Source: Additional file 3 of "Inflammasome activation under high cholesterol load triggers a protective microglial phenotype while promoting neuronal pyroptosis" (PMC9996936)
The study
The authors load cultured microglia and SH-SY5Y human neuroblastoma cells with cholesterol, expose them to bacterial products or amyloid-β, and test how this affects inflammasome activation and cell death.

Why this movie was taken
It is the mock-treated control in a set of four live movies; the others show cells given amyloid-β alone, with cholesterol loading, or with cholesterol loading plus a glutathione ester. SH-SY5Y cells were transiently transfected with mNeonGreen-tagged gasdermin D (green), a protein that can form membrane pores in pyroptotic death once cleaved; green shows where the tagged protein is. No other marker is described. Single-panel spinning disk confocal imaging, 60× objective, 37 °C, 5% CO2. The methods give one image every 20 min for 8 h; this file has 13 frames (about 10 distinct), so it may be an excerpt. No clock or scale bar is visible in the supplied frames.

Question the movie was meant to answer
In mock-treated cells, how is tagged gasdermin D distributed, and do its distribution, cell shape or cell integrity change during imaging?

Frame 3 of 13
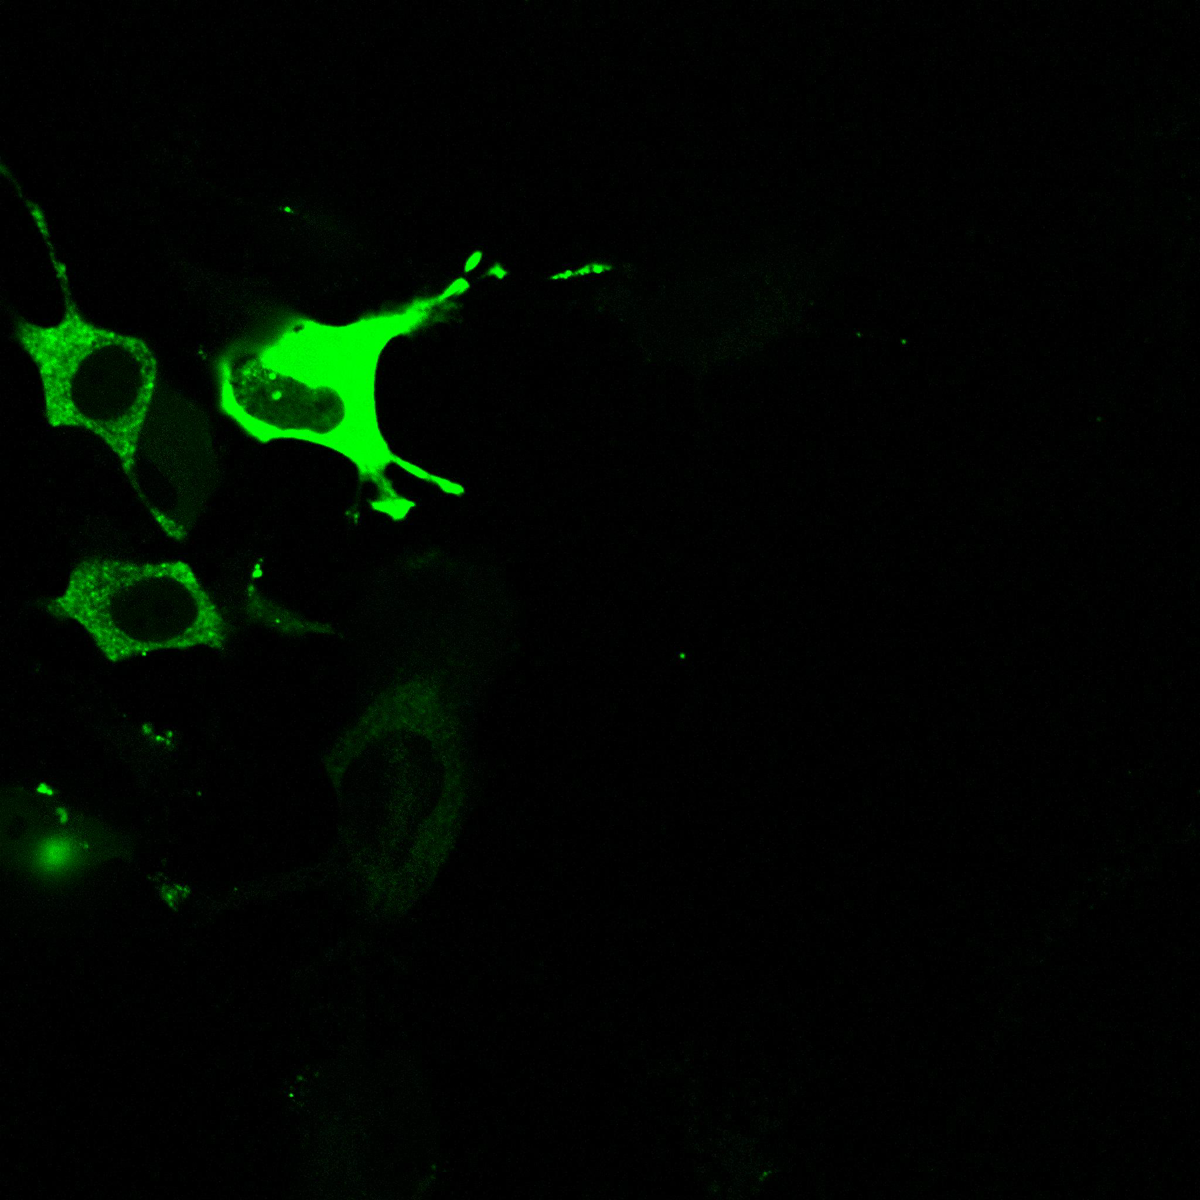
These neuroblastoma cells are holding gasdermin D in what looks like its resting, cytoplasmic state. In other work, full-length gasdermin D is autoinhibited: its C-terminal domain masks the pore-forming N-terminal domain until inflammatory caspases, switched on by inflammasomes, cut the linker. The freed N-terminal fragments then insert into membranes and assemble pores, and cells can swell and lyse. The study asks whether amyloid-β and cholesterol loading push cells down this path; these mock-treated cells supply the baseline.

Two moderately expressing cells keep angular, attached bodies with tapering processes, and their tagged protein fills a finely granular cytoplasm around a dark oval nucleus. That exclusion fits a fusion of roughly 80 kDa, probably too large to diffuse readily through nuclear pores. Neither cell concentrates the signal in a continuous rim at its surface, and neither has ballooned. Expression varies widely, as expected when transient transfection delivers uneven plasmid doses: one cell is so loaded that its saturated cytoplasm hides any membrane enrichment. Its indented, dimmer nuclear region contains a few bright spots, and beaded fragments lie beyond its process, possibly overexpression stress or thin neurites crossing the optical plane. The tag cannot distinguish intact from cleaved protein by itself, so the later frames must test stability.

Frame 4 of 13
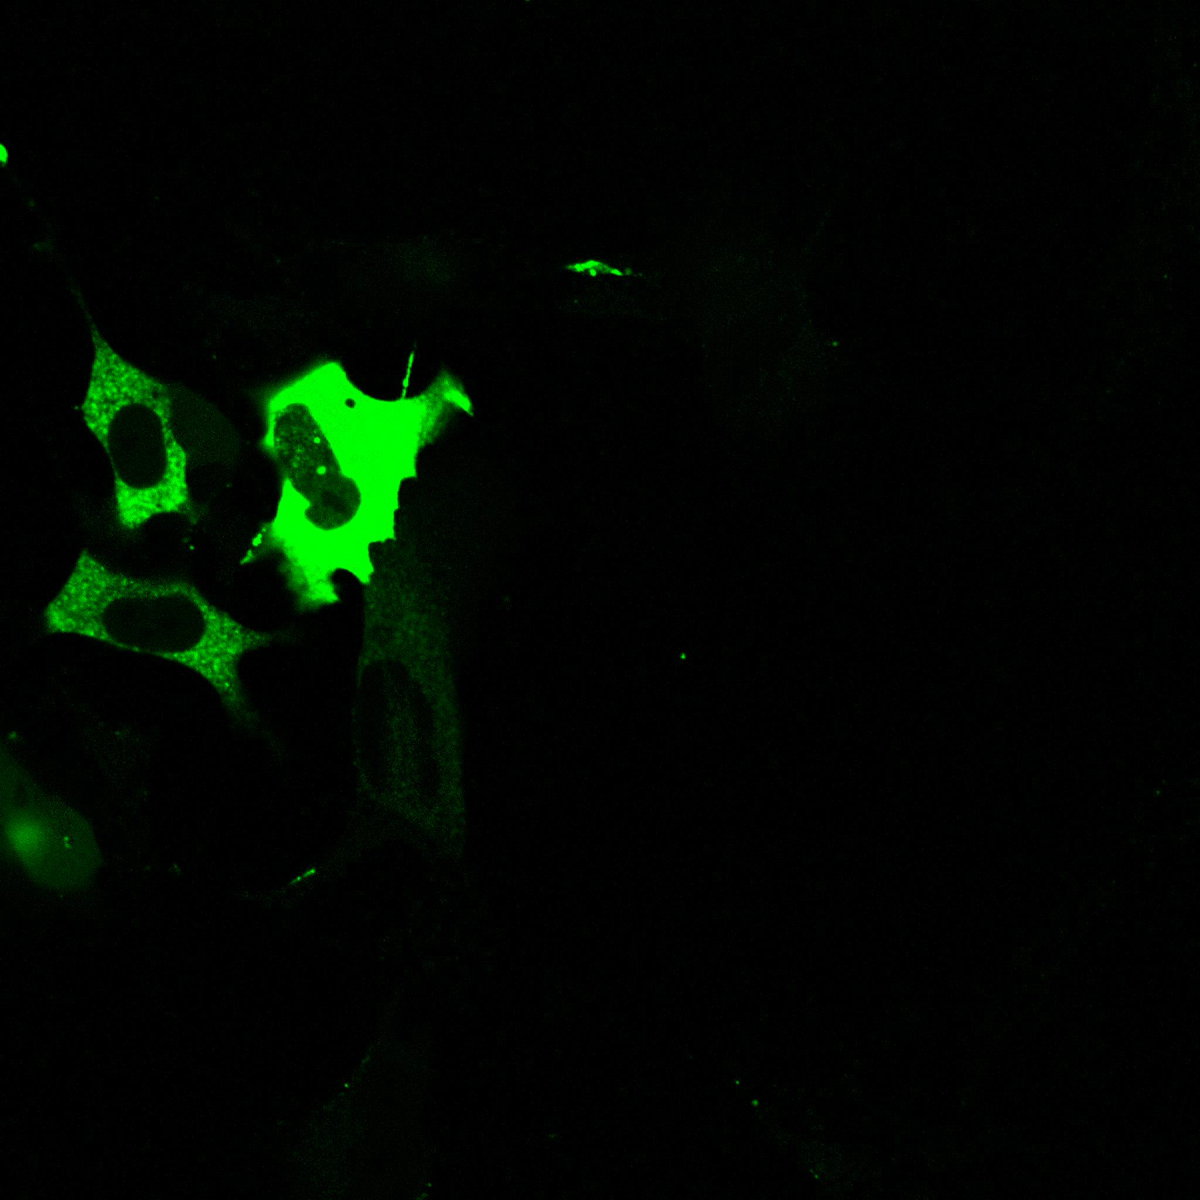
These mock-treated cells are remodelling actively while keeping gasdermin D in the cytoplasm, which is motility rather than lysis. The heavily expressing cell and its dim neighbour have closed the gap between them: the bright cell has withdrawn its long process and spread its body downward, while the dim cell has elongated upward until the two touch along the bright cell's scalloped edge. Such arcs usually form where actomyosin tension pulls membrane inward between adhesion points. The bright cell's nucleus has turned with the body but keeps its constriction and paired bright spots, so those spots are persistent structures, and a cell this mobile is unlikely to be dying. The beaded fragment past its former process remains, perhaps an adhesive remnant left behind or part of another neurite.

Of the two moderate expressers, one has pulled in its trailing process and the other has extended new arms. Both still exclude the protein from smooth, oval nuclei and show no obvious signal loss, continuous rim or ballooning, so there is no sign of pore-driven rupture. Saturation still hides membrane enrichment in the brightest cell.

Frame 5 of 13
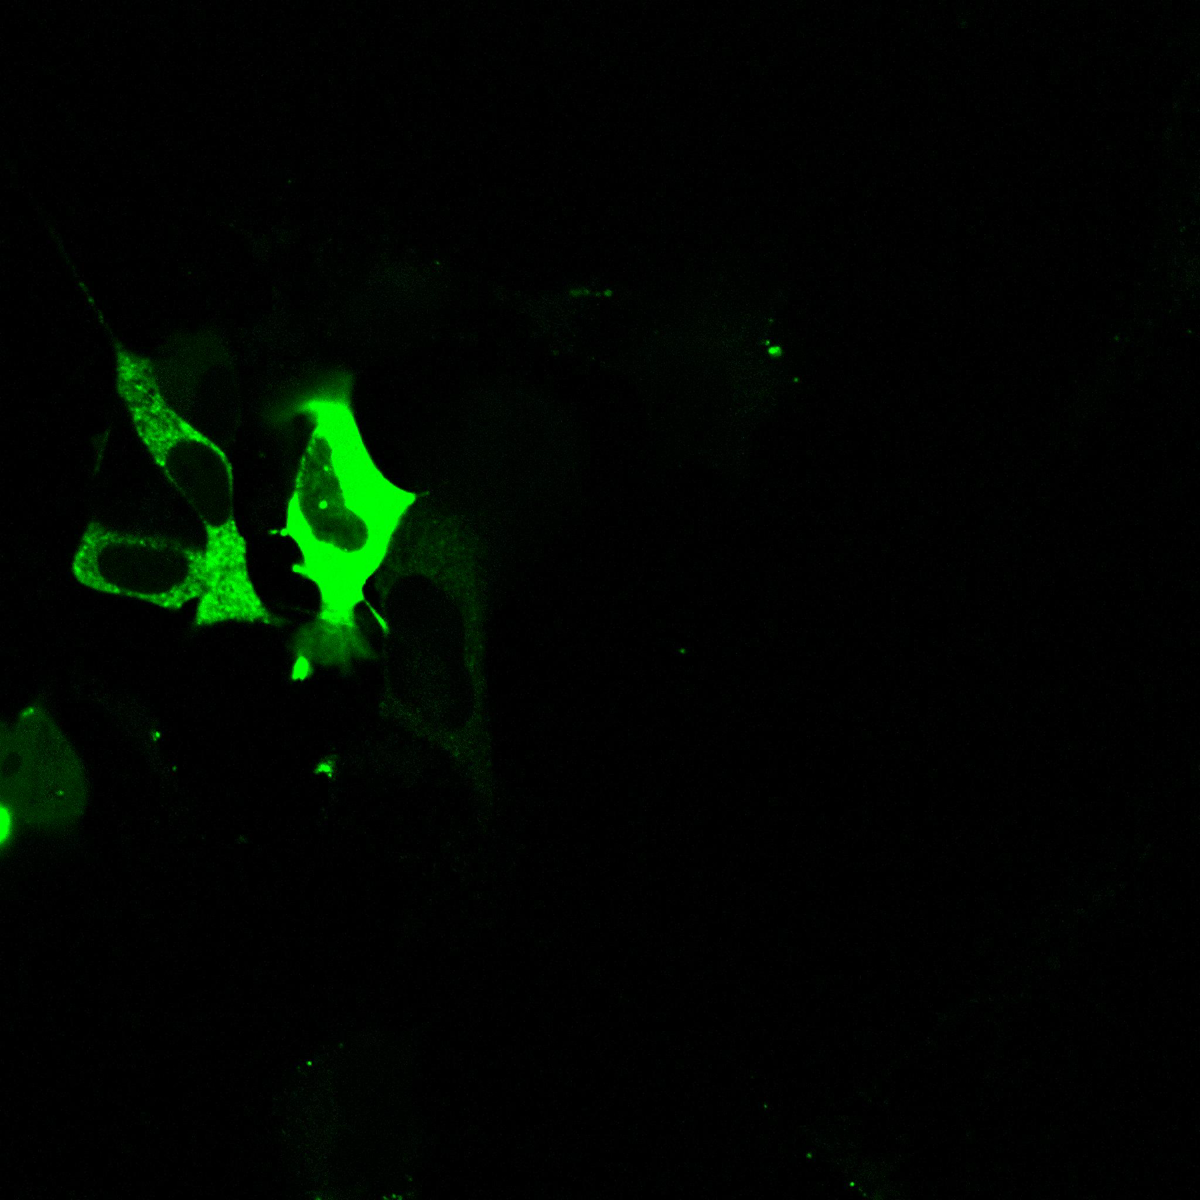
The mock-treated cells are still crawling and contracting, and gasdermin D stays cytoplasmic. The upper moderate expresser has stretched into a long bipolar cell, its nucleus now in a narrow waist with granular cytoplasm packed at both ends. It meets its lower neighbour, which has compacted; their boundary is unresolved, so contact is clear but fusion cannot be inferred. The bright line beside the waist nucleus is probably cytoplasm squeezed against the membrane, since it is confined there rather than encircling the cell as pore-forming fragments might.

The heaviest expresser has drawn in its broad body to a tapered shape with concave edges, consistent with actomyosin pulling between adhesions. Its lower end opens into a dim fan, probably a thin lamella or a retracting edge. Bright debris lies just beyond, perhaps shed cytoplasm, but the cell keeps its saturated signal and indented, spotted nucleus, arguing against lysis. The fragment beyond its old process has dwindled to faint beads, so it is breaking up or leaving the optical plane.

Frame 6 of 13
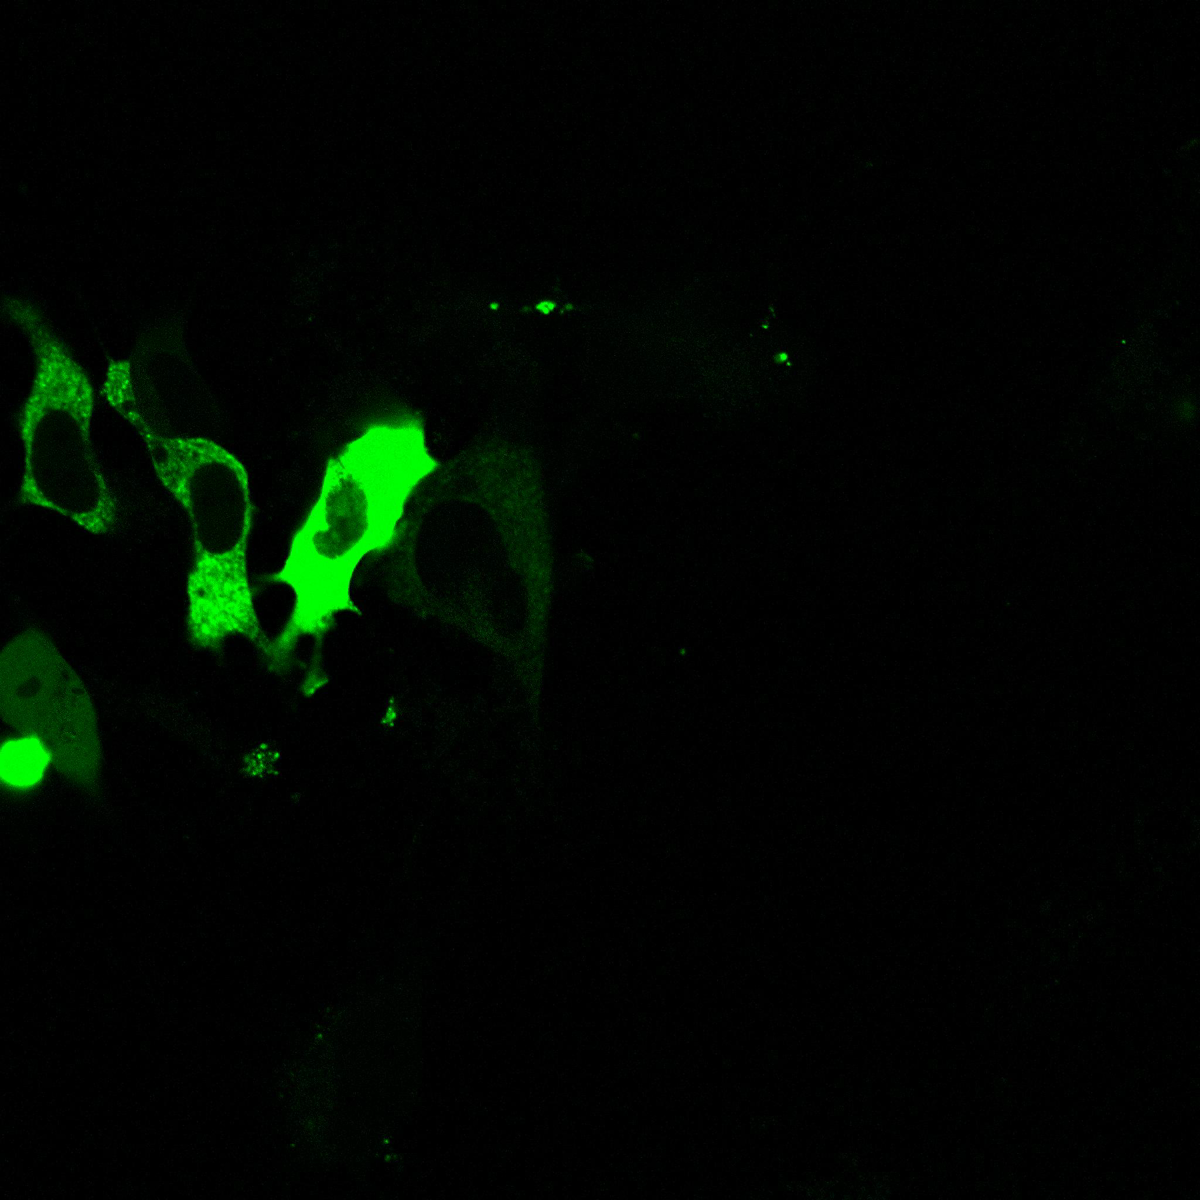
The mock-treated cells are swapping contacts through crawling, and gasdermin D remains cytoplasmic. The compact cell has probably detached from its bipolar partner, moved away and elongated, since a similar cell now lies beyond the gap; if so, their contact was adhesion, not fusion. The bipolar cell has widened around its nucleus, and both still show clear nuclear exclusion without a continuous rim.

The heaviest expresser has shifted its body away from its lower end, which trails as thin arms toward the bipolar cell, resembling retraction fibres on remaining adhesions. Its nucleus stays indented, but the spots are no longer distinct. The debris I called possibly shed may be an arm tip, and the distant beads have brightened again, so focus or movement explains them better than breakup.

At the field edge, a dim cell shows nearly uniform signal without clear nuclear exclusion, perhaps from cleaved tag or permeability changes. The saturated round body against it could be a rounded or dying cell, but nothing here identifies pyroptosis.

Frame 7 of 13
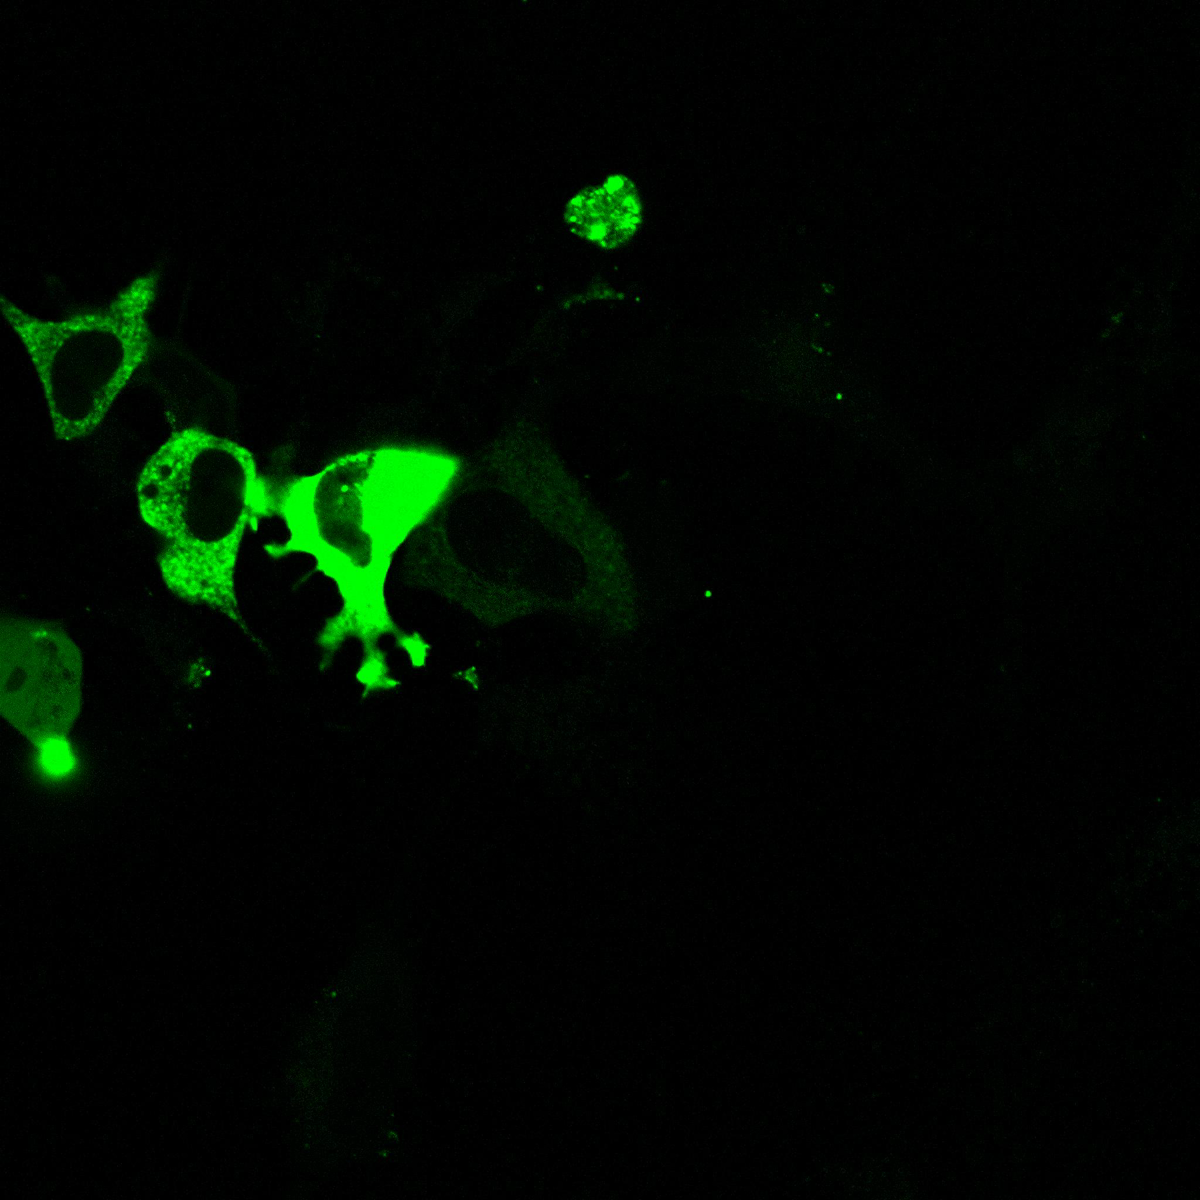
The mock-treated cells keep extending and retracting arms, and gasdermin D stays cytoplasmic in the moderate expressers. The outer one has gone from spindle-shaped to three-armed; the formerly bipolar one has withdrawn its upper process and gathered its cytoplasm beside the nucleus, leaving a thin tail. Its rounded side contains two dark vacuoles, perhaps endosomes or lipid droplets, but the granular cytoplasm and clear nuclear exclusion argue against the pale ballooning typical of pyroptosis.

The heaviest expresser now sends out several blunt, bright-tipped arms and touches this cell at a new site. A spot is distinct again in its curved nuclear region, so its earlier disappearance was probably a focus effect.

The dim edge cell retains its diffuse signal and outline, making open lysis less likely; free tag or smaller fragments could explain that pattern. A round, clumped body has appeared above the remnant beads, possibly a dying cell or debris drifting into focus, but its origin and death pathway are unseen.

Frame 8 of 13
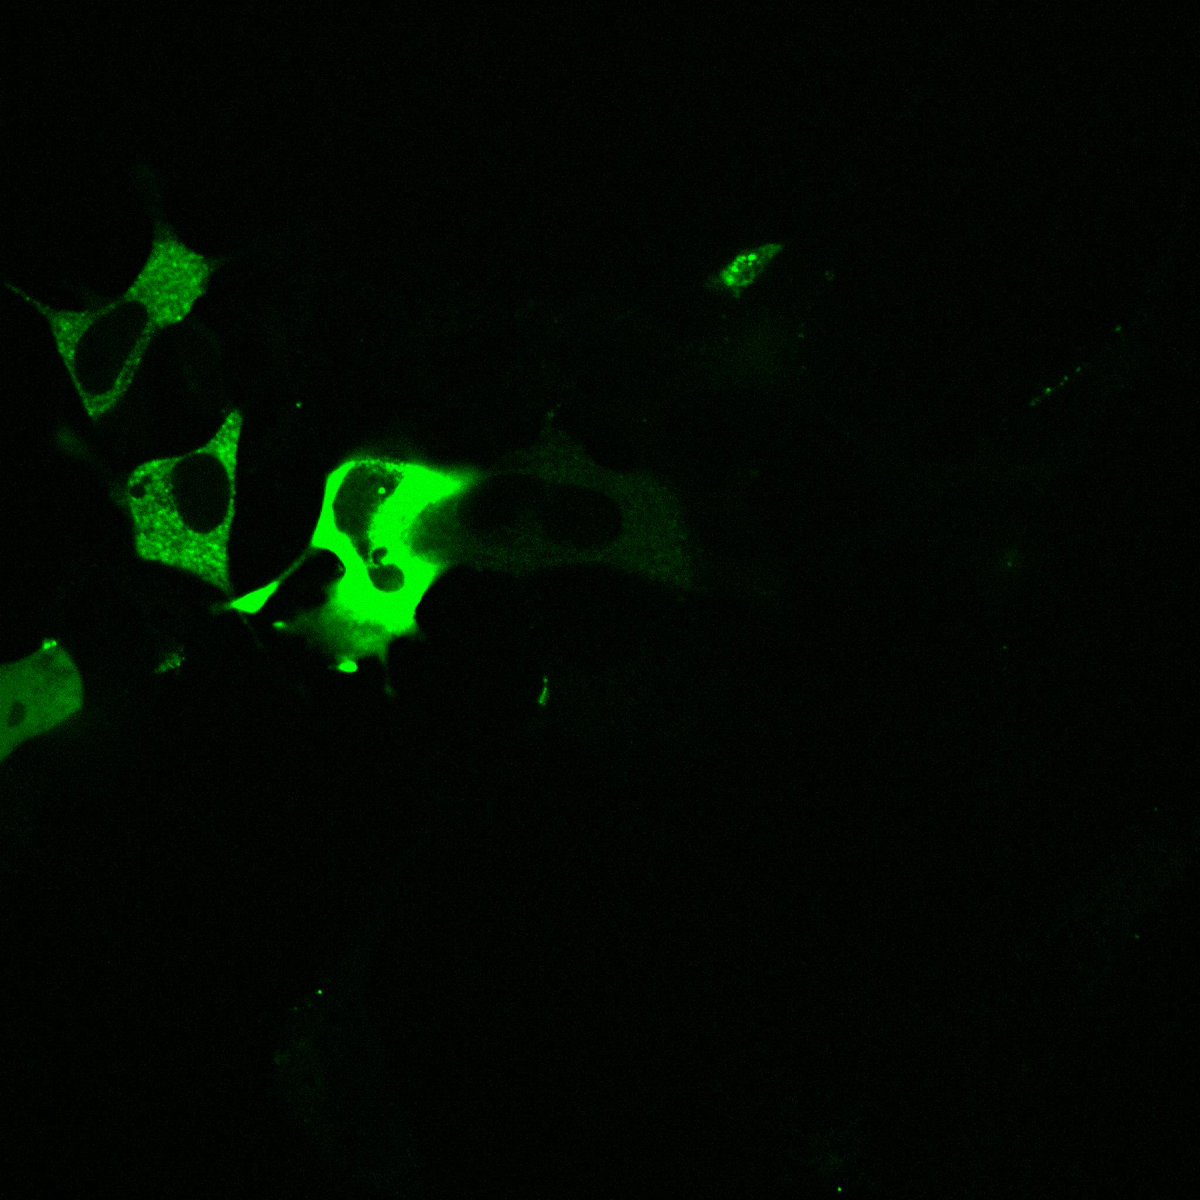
The mock-treated cells keep turning over their protrusions, and gasdermin D stays cytoplasmic in both moderate expressers. The cell with the rounded, vacuolated side has become angular again and put out a new upward arm, so that rounding was reversible shape change rather than the start of lysis. Its outer neighbour has moved much of its granular cytoplasm into a broad upper lobe, and both nuclei still exclude the tag.

The heaviest expresser has replaced its blunt lower arms with a dim, fan-like edge, probably a thin lamella. It keeps contact with its neighbour through a slender tether ending in a bright foot, probably a retained adhesion. Below its nucleus lie new round and crescent-shaped dark areas, possibly nuclear lobes or vacuoles; its saturated signal persists, so nothing suggests emptying.

The edge cell remains diffuse, but its saturated attached body is gone, leaving that body's identity unresolved. The clumped body has also vanished; a smaller granular fragment farther off could be the same object, though 20-minute sampling cannot link them.

